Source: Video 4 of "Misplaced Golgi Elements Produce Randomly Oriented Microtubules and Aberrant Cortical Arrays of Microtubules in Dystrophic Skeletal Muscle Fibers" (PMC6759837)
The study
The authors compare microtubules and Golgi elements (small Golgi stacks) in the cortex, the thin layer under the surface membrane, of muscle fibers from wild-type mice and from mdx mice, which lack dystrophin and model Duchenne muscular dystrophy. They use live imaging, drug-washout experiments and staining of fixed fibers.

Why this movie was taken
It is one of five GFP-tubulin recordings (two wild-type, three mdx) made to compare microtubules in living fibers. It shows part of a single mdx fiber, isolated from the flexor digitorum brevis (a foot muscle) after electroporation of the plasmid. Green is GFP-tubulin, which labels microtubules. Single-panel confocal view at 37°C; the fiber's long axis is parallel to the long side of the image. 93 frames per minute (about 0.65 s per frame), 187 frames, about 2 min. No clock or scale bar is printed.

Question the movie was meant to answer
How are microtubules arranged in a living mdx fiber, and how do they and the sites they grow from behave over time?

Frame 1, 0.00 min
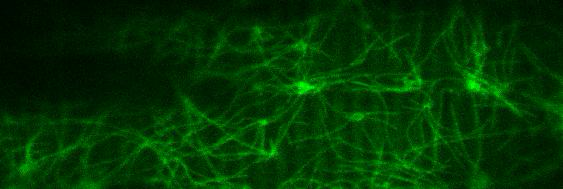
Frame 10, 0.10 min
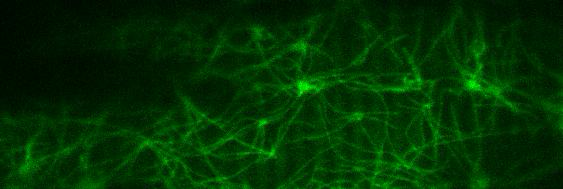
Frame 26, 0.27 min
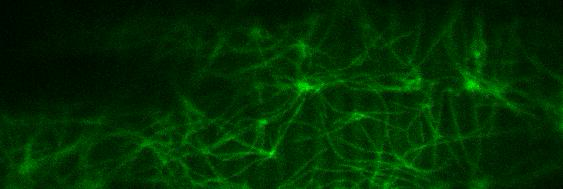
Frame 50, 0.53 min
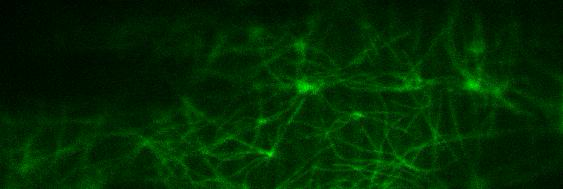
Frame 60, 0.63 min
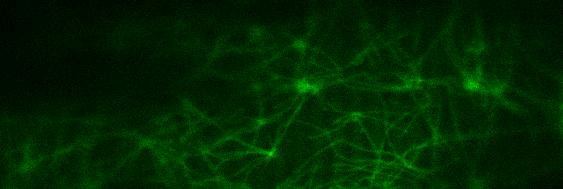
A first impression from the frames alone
A lost aster centre seems to come back at nearly the same spot. The aster has a compact core and radiating rays at the start and loses the core between about 0.30 and 0.50 min, while much of its surroundings stays traceable. Loops cross the region around 1.14-1.19 min. By about 1.25 min rays diverge near the old position, and at 1.98-2.00 min a small convergence with a side arm lies almost where the first core was. My inference is a cortical site that outlasts its visible array and is refilled, as a hidden Golgi element holding microtubule ends might be. The alternatives are a chance recrossing of microtubules or the core leaving and re-entering the focal plane. The notes treat this site mainly as lost; the return makes an empty-but-persistent site worth considering.

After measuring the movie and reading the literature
A faded microtubule hub re-forms almost in place
In one dystrophic mouse muscle fiber, one small star of microtubules fades over about a minute and a weaker convergence re-forms within about 0.3 micrometres of the old centre, but this is one event among 22 emptied junctions in the film, about what chance crossings could give, so it does not show that a hidden organizing site stayed there.

The small aster beside the central strand fades and a weaker convergence re-forms close by: one event in one fiber. Core contrast starts at about 0.86, is halved by 0.5 min as rays disappear, and is nearly gone at the old position from 1.1 to 1.5 min. From 1.54 min a compact convergence reappears 2-3 pixels (0.17-0.27 um) away, at about half the first contrast. The first reader placed the full loss and the return too early.

The evidence does not show that a hidden site persisted. No Golgi marker, EB3 or z-stack exists for this movie, so the direct test cannot be run. The indirect test was run and does not support the claim once counts are included. For a single site on a surviving filament, a newly gained peak this close has about a 0.9% chance before the brightness jump. But 22 junctions emptied in the film, and only 1 regained such a peak, an outcome expected by chance in roughly one film in six. After the jump it is 2 of 22. Emptied junctions as a group are no closer to later peaks than random filament points (1 of 22 and 4 of 22, against 16-18%).

Other movies agree. None of five shows an aster that returns. In Videos 1, 2, 3 and 5, five returns by the same score are plain crossings or bundle edges; Video 9 has none.

The rays suggest a meeting place as much as a source. One shortened inward to the core; another lost its core end first and receded outward. The simplest inference is mixed polarity. The late side arm seems to move toward the site, by a small margin. An arm that appeared to grow outward from the fading core did not hold up firmly.

Focus is a minor rival: nearby filaments stay resolved, and the return begins while sharpness and two neighbouring foci are near their lowest. The brightness jump at frames 160-162 exaggerates the later rise.

The source paper shows this aster, unmarked, in Fig. 2D, calls organizing centres static and mdx growth stochastic, and shows asters without Golgi staining during drug recovery. It does not describe this loss and return in the parts read. I judge re-convergence on surviving tracks about 70% likely, a persistent site about 20%, focus about 10%. What is new is one followed example, of modest interest; its cause is untested.

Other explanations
(1) Persistent hidden site, e.g. a Golgi element, refilled: about 20%. For: this was the strongest of the emptied junctions that regained a peak (0.85); it is the only peak gained in a local 120x90 px box before the jump; single-site chance on filaments 0.9% before the jump, 1.4-3.4% at the end. Against: 1 of 22 once all emptied junctions are counted; site picked afterwards; mixed ray polarity; no marker. The right-hand arm that seemed to grow outward from the faint core (frames 47-94) is not secure: outward at 2 of 3 offsets, bootstrap slope -0.3 to 2.0. (2) Recrossing on surviving tracks: about 70%, as above. For: same score returns at crossings elsewhere; a strand above and one lower left persist for most of the film. Against: a gained peak is rarer on filaments (about 1%) than any peak (16%). (3) Focus: about 10%. Against: filaments within 5-10 px stay resolved in the minimum; the rise at 1.54-1.67 min happens while view sharpness is near its lowest and foci F2 and F5 are at or near their minima. For: contrast rises again at the jump together with F2 and F5; single plane. (4) Drift or repeated frames: rejected; bleaching alone cannot move or restore a core (inference).

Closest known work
Nearest, opened: PMC6759837 (the source). Same: this movie, static MTOC, stochastic growth, crossing foreign microtubules, asters without Golgi staining. Left as new: one followed example of an aster emptying and a weaker convergence re-forming 2-3 px away, with one ray shortening from its core end. Oddoux et al. 2013 (static Golgi elements in WT fibers) is known here only through the source's summary; not found in searches, not opened. PMC10171867 (opened, passages): takes filament intersections in mouse FDB fibers as nucleation sites; those passages describe no emptying and refilling. PMC4639703 and PMC9239687: search entries only, not opened (Golgi-derived nucleation; CAMSAP2 nucleation centres). Searches covered open titles and abstracts only.

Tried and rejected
First registration call failed on a version argument and was replaced. The area-based null (0.25%) was too kind and is replaced by the filament-confined one with all 22 emptied junctions. The column-shuffle test of front direction gave p 0.016 for every arm, including one with no consistent direction, so it is not discriminating and is not used. Late arm 1: direction undetermined (bootstrap -1.1 to 0.6), so the earlier outward fit is dropped. Right-hand arm: outward growth from the faint core withdrawn as firm evidence. Contrast score marks many crossings, not only asters (50 early peaks of 0.5 or more). Ray A's fit depends on path offset for speed (slope 0.3-0.4) and at one offset is weak (0.017), though the direction is the same.

